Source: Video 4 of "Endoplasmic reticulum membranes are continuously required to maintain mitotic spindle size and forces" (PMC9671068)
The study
The authors use microinjection in living Drosophila syncytial embryos, where many nuclei divide in a shared cytoplasm, to arrest the cell cycle and acutely perturb the ER, and test whether this affects the mitotic spindle.

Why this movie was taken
It is part of the description of ER dynamics before any ER perturbation. Embryos carry Lys-GFP-KDEL, a reporter of the ER lumen, and were injected with dominant-negative UbcH10 (C114S) to arrest them in metaphase. This is a FRAP (fluorescence recovery after photobleaching) experiment: small circular regions at spindle poles are bleached at the second time point; the first frame is the pre-bleach reference. Single panel, one confocal plane, inverted grey scale (dark = more GFP). Spindles and chromosomes are not labelled. The methods mention that labelled vesicles can drift into measured regions, and that collective spindle movement was corrected. Frames are 0.25 s apart; the printed clock, in seconds, runs from 0.00 to 49.75. Scale bar 10 µm.

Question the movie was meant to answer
Does the luminal ER signal change in the bleached regions over time, and if so, how fast and how completely?

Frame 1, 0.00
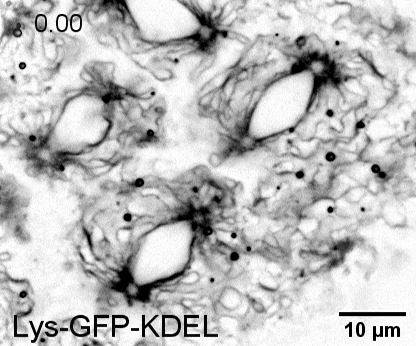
In this syncytial fly embryo, several mitotic spindles share one cytoplasm, and each has gathered its own domain of endoplasmic reticulum. Lys-GFP-KDEL reports the ER lumen, where KDEL-receptor retrieval keeps the protein resident. The ER is kept out of each spindle, leaving a GFP-poor, lens-shaped interior; in another recording of the study, with tubulin and histone labelled under the same arrest, spindle microtubules and chromosomes fill this space. Membranes line the interior as a spindle envelope and crowd most densely around the poles. The small paler core at each pole is probably the centrosome, since a tubulin focus sits in the same place in that labelled recording. In these embryos, polar ER accumulation needs astral microtubules but seems largely independent of dynein, judged by the ER protein Rtnl1 (PMC6932760). Farther out, the ER loosens into curved sheets or tubules, seen here in cross-section, with GFP-rich round bodies, some ring-like, that are probably the vesicles noted in the methods.

Dominant-negative UbcH10 blocks APC/C-dependent ubiquitination, so cyclin B and securin should persist and hold the spindles in metaphase. The intact, elongated envelopes fit that arrest, though a single frame cannot prove it.

This is the pre-bleach state, with polar ER rich in luminal GFP. Bleaching small polar patches will test whether unbleached protein can enter from neighbouring ER: rapid, extensive refilling would support a connected lumen with mobile contents, while lasting loss would suggest isolated or immobile pools. Membrane movement could also contribute to refilling.

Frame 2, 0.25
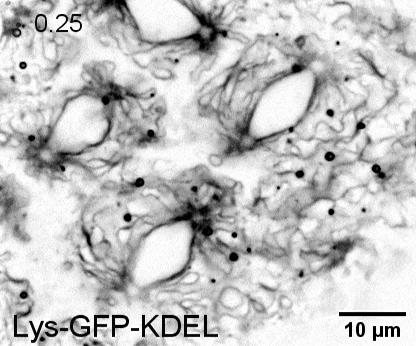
Two spindle poles have just lost most of their fluorescent luminal GFP: the upper pole of the right-hand spindle and the lower pole of the bottom spindle. The laser has destroyed the fluorophore there, so the KDEL protein is probably still in the lumen but dark. The dense ER around each pale core drops to roughly 40% of its signal, while the opposite poles and neighbouring spindles keep theirs, ruling out a general loss of ER or focus. The spindle interiors keep their shape, so the membranes probably remain in place.

At both spindles, the envelope running away from the bleached pole also pales, and the loss tapers off over about 7 µm instead of ending at a sharp edge. Bleached and unbleached protein are probably already exchanging through a continuous lumen during the bleach. Stray laser light is the other explanation, but under the same arrest the ER membrane protein Rtnl1, in the study's companion recording, loses signal only within about 4-5 µm; that comparison assumes similar laser settings. A GFP-rich spot on the envelope beside the right-hand spindle's bleached pole stays strong, either just outside the target or in a separate vesicle. Recovery cannot be judged yet; these poles now set the starting point.

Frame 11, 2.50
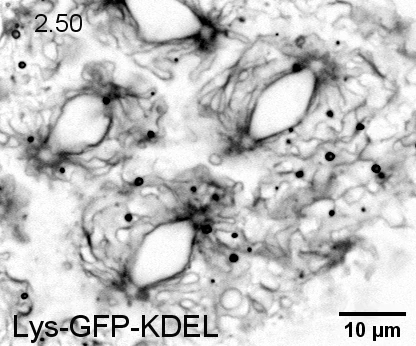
Unbleached luminal GFP is moving into both bleached poles, so the ER there is still connected to the surrounding network and much of its reporter is mobile. Both poles regain signal already by about 0.75 s and have recovered close to half of their loss by 2.50 s. The ER flanking the bottom spindle's pale core and the envelope next to it are clearly GFP-richer, and the right-hand spindle's upper pole regains a halo with strands fanning outward. Meanwhile the ER about 6-10 µm from each bleached pole pales by several percent beyond the general decline, as expected if it gives up bright protein and receives bleached protein in exchange.

The envelopes and nearby tubules or sheets hardly move while the signal returns, and no GFP-rich vesicle moves in to account for it. Under the same arrest, the ER membrane protein Rtnl1, bleached at a pole in the study's companion recording, has regained less than a tenth of its loss by this time. Both observations favour soluble protein spreading through a standing lumen over new membrane arriving, though some bleached GFP regaining fluorescence could add to it.

The pale cores persist, supporting a centrosomal region with little ER. Both poles remain lighter than their unbleached partners, so recovery is partial so far.

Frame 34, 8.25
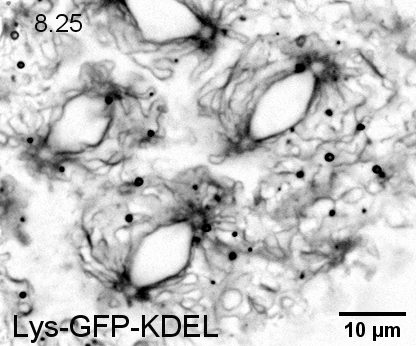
Unbleached luminal GFP has now refilled most of both bleached poles, so most of the reporter there must be mobile and the polar ER must be well connected to its surroundings. Both poles follow nearly the same course, regaining about two-thirds to four-fifths of their loss by 8.25 s and gaining more slowly after about 4.5 s. The right-hand spindle's upper pole again has a halo with strands radiating outward, but it is still paler than before the bleach. Slowing is expected of diffusion, because the concentration difference driving net exchange shrinks as bleached and unbleached molecules mix. The ER several micrometres beyond each pole, which paled during the first seconds, stays slightly depleted, so it is a likely source of the protein that moved in.

The envelopes of both bleached spindles and their ER strands largely keep their arrangement, which again favours protein movement over membrane delivery. A GFP-rich body becomes distinct beside the bottom spindle's other, unbleached pole, so it cannot explain the refilling. Both pale cores persist, showing that recovery restores the original ER pattern around the presumed centrosomes. Refilling is not yet complete.

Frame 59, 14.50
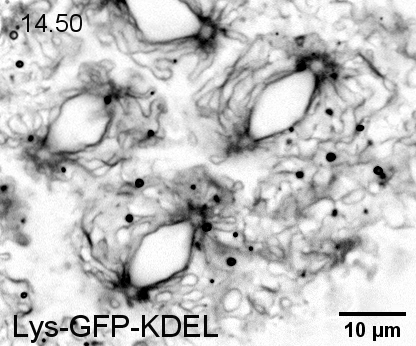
Luminal GFP keeps refilling both bleached poles, now much more slowly. Each has regained roughly 85-90% of its loss by 14.50 s, up from about three-quarters at 8.25 s. The collars around both pale cores grow denser, most visibly at the right-hand spindle's upper pole. The unbleached poles hold steady or decline slightly over the same seconds, so the gain is continued exchange and not a general change of focus. Diffusion predicts this slow tail: nearby ER mixes first, and bright protein must then come from farther away.

The round GFP-rich bodies keep moving independently of the envelopes. One beside the bottom spindle's unbleached pole drifts about 1 µm, and from about 10 s a compact spot becomes prominent at the outer edge of the right-hand spindle's recovering collar. A second body, on the envelope where it meets that collar, has been there since the bleach. Either could inflate an intensity reading, but the broad collar between them cannot be explained by them. The spindle interiors neither lengthen nor close, consistent with continued metaphase arrest.

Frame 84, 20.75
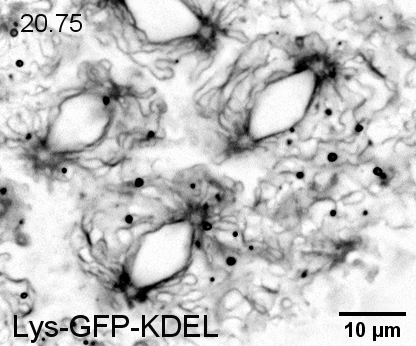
Luminal GFP at the two bleached poles is reaching its plateau: a last small gain, a few percent of the pre-bleach signal, brings both to within about a tenth of full recovery, and the rise has nearly stopped by about 18-20 s. Exchange probably continues, but mixed bleached and unbleached molecules now move both ways with little net flow. The compact spot at the outer edge of the right-hand spindle's collar stands out less as the ER around it densifies, so the recovered signal belongs to the collar itself. The pale core there becomes less distinct, perhaps because the pole shifts slightly through the optical plane or because out-of-focus ER adds haze.

The ER between the right-hand and bottom spindles is more changeable. Small loops and sheet-like patches there bend and reshape within seconds, while the envelopes and polar collars keep their form. Microtubules probably anchor the spindle-associated ER more firmly, although out-of-plane movement could contribute to the peripheral changes. Some round bodies show paler centres, suggesting that their GFP is concentrated in a shell. The unchanged spindle outlines still fit metaphase arrest.

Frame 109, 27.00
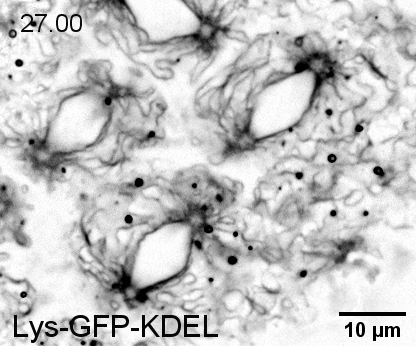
Little changes at the bleached poles, and that steadiness supports the plateau. Both polar collars stay GFP-rich for another 6 s, so no slowly exchanging pool is adding visible signal. Luminal GFP probably still diffuses in and out, with bleached and unbleached molecules now well mixed; a small immobile fraction could escape the eye. The right-hand pole's pale core is at its faintest contrast so far, while its collar is as dense as ever, which points to a small shift of that pole through the optical plane.

The GFP-rich bodies vary more than the spindle ER. Between the right-hand and bottom spindles, one body gradually opens from a nearly solid disc into a clear ring, while a smaller one near the right-hand envelope fades. A hollow body moving slightly through the optical plane could produce the ring, so this need not mean that its contents changed. At the right-hand spindle's recovered pole, the spot on the outer edge of the collar shrinks, whereas the separate body on the envelope beside the pole keeps its strength and could still bias a measurement there.

Peripheral ER loops shift only subtly, and the spindle envelopes neither elongate nor close, still consistent with metaphase arrest.

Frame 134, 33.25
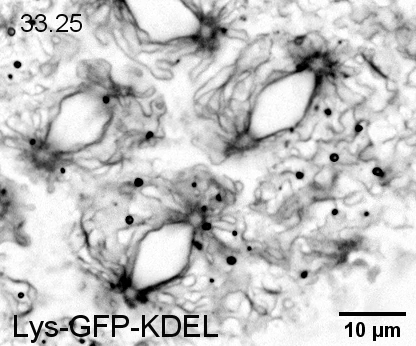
Luminal GFP at the two bleached poles holds its plateau, now about 33 s after the bleach. At the right-hand spindle's recovered pole, the spot at the collar's outer edge merges into the surrounding ER without the collar losing signal, so the ER itself holds the recovered GFP; the separate body on the envelope beside the pole stays strong.

The bottom spindle's unbleached pole shows its pale core more clearly, with strands radiating from it. That core has been visible since early in the recording, so its contrast is sharpening and it is not newly formed. This pole is probably shifting slightly through the optical plane, although the ER could also be rearranging around it. Nearby bodies support a focal contribution: one to the left of this pole gains a pale centre while a ring beside the pole becomes nearly solid. Near the right-hand envelope, one small body strengthens briefly at about 28.5 s and fades again by 33 s, while a different small spot closer to the recovered pole becomes clearer. The spindle interiors keep their length and shape, as expected if the metaphase arrest is holding.

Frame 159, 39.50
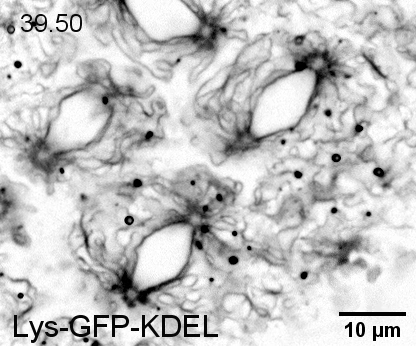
Luminal GFP stays near its plateau in both bleached poles. Their collars remain dense nearly 40 s into the recording, so the refilling was not transient and no slower phase of recovery is visible. Net exchange is probably close to zero, with mixed molecules still diffusing both ways. The right-hand pole's pale core, partly veiled in the preceding intervals, begins to clear again, which fits a focal shift being reversed.

The peripheral ER keeps remodelling slowly. Between the right-hand and bottom spindles, a thin wedge of ER broadens into a rounded, sheet-like patch and the neighbouring patch changes its outline, through either membrane reshaping or a sheet tilting into the optical plane. The polar collars and envelopes keep their form meanwhile, consistent with firmer anchoring to the spindle.

The GFP-rich bodies still come and go: one appears near the right-hand spindle's lower envelope within the last second, and one at the left spindle's lower pole fades. Such abrupt changes suggest movement through the focal plane. The body on the envelope beside the right-hand spindle's recovered pole is steadier; it only looks more prominent as the collar next to it thins a little. The spindle interiors do not elongate, so arrest appears to hold.

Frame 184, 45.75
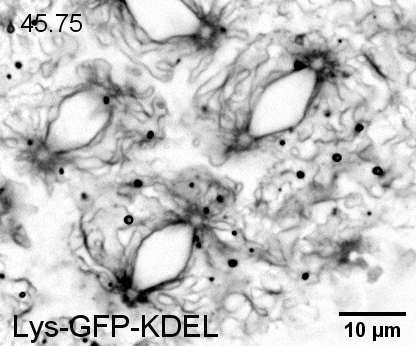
The luminal GFP at both bleached poles stays high about 45 s after the bleach. Their collars remain dense around pale cores, with no late phase of gain, so most of the reporter appears to belong to one exchanging pool.

The pale core of the right-hand spindle's recovered pole clears further, and that of its unbleached lower pole, visible at the start but faint around 42 s, becomes distinct again; the top spindle's pole shows a slightly clearer core too. Several poles clearing together suggests a slight focal shift through centrosomal regions rather than local ER loss. The ER-poor core at poles that were never bleached makes it a common feature, not a product of bleaching.

GFP-rich bodies change at different moments. The large one beside the bottom spindle's unbleached pole starts to shrink at about 41 s, leaves a blurred remnant at 42.5 s and is gone by 45.75 s. Next to it, the elongated body along the envelope resolves into two touching bodies at about 41-42 s. Another in the peripheral ER fades near the end. They probably move through the plane independently. Sheet-like patches between the spindles slowly lose their outlines, while the spindle interiors do not elongate, still consistent with arrest.

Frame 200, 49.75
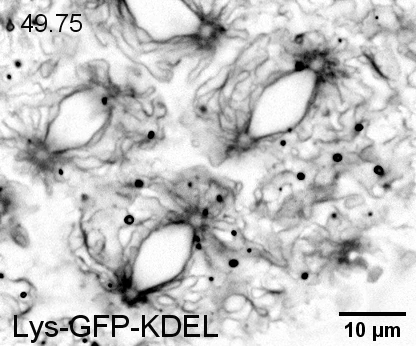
The luminal GFP at both bleached poles ends the recording close to its plateau, with dense collars around pale cores. The refilling was half complete about 2-3 s after the bleach, about three-quarters complete by 8 s and nearly level by 15-20 s. Allowing for the slow decline elsewhere, recovery reaches roughly 90-100% of the loss, but parts of the pre-bleach collars were saturated in this display, so the true figure may be lower. The right-hand pole ends slightly paler than at its peak, as the unbleached top pole also does, so acquisition bleaching or focus explains this better than renewed loss. This fits a largely mobile reporter diffusing through a polar ER lumen that stays connected to its surroundings during metaphase arrest.

Between the right-hand and bottom spindles, the sheet-like patch that had blurred regains a sharper, roughly triangular outline within about 2 s. Its return suggests that a sheet tilted or shifted through the optical plane, rather than being dismantled. A small GFP-rich spot sharpens on the right-hand spindle's lower envelope while another body nearby fades, again probably by moving in and out of focus. The interiors of the two bleached spindles, about 10.6 and 9.4 µm long, are no longer than at the start, so nothing here suggests escape from arrest.

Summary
In these syncytial embryos, ER is kept out of each spindle's interior, wraps it as a membrane envelope and gathers densely around the poles. Dominant-negative UbcH10 should hold metaphase by blocking APC/C; the interiors of the two bleached spindles neither elongate nor close over 49.75 s. At 0.25 s the bleach removes most fluorescent luminal GFP from two poles, the upper pole of the right-hand spindle and the lower pole of the bottom spindle. Unbleached protein then enters through ER that largely keeps its arrangement. Both poles follow nearly the same course: signal returns within the first second, is about half restored at 2.50 s and about three-quarters restored at 8.25 s, and rises slowly to a plateau by about 15–20 s. Meanwhile the ER 6–10 µm away pales during the first seconds, as expected of a source that exchanges bright for bleached protein. Both collars stay dense to the end, the right-hand one paling slightly after about 35 s together with the unbleached top pole. Peripheral sheets and loops change shape, and GFP-rich bodies drift or come and go, probably through the focal plane.

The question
Yes, the luminal signal changes: it drops at 0.25 s, then recovers quickly and extensively. Corrected for background and for the slow decline elsewhere, half of the recovery takes about 2–3 s at both poles. The plateau is roughly 90–100% of the lost signal, depending on region and reference. This completeness is an upper estimate, because parts of the pre-bleach collars were saturated in the display, and slight focus changes affect the late values. Two GFP-rich bodies at the right-hand pole do not drive the result: leaving them out gives the same course. A mobile reporter in a connected lumen is the best explanation. The study's companion recording argues against membrane delivery: under the same arrest, the ER membrane protein Rtnl1, bleached in regions at a pole and along an envelope, regains under a tenth of its loss by 2.5 s and only about a third to two-fifths by 14.5 s.

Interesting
First, the envelopes beside both bleached poles also pale at 0.25 s, the loss tapering over about 7 µm, and recover with the poles. The envelope and polar ER probably share one lumen (moderate confidence). Stray laser light could add to the dimming, although the Rtnl1 bleach ends within about 4–5 µm; laser settings may differ. Bleaching one pole continuously and measuring loss along the envelope and at neighbouring spindles would test this and show whether domains are separate.

Second, some GFP-rich bodies appear as rings around paler centres, for example left of the bottom spindle's upper pole at 39.50 and 49.75 s. ER may wrap a droplet or yolk granule, or GFP may line a vesicle. The shell is clear; its identity is a guess. Lipid, yolk and lysosome markers, z-stacks and bleaching single bodies would distinguish these.

Third, peripheral ER reshapes while polar collars and envelopes hold their form. Microtubules may anchor them: in these embryos, depolymerizing microtubules disorganizes ER at the spindle and its poles (PMC6932760). Focus changes complicate the reading here (low to moderate confidence). Fast z-stacks with labelled tubulin, before and after acute depolymerization during the arrest, would test it.

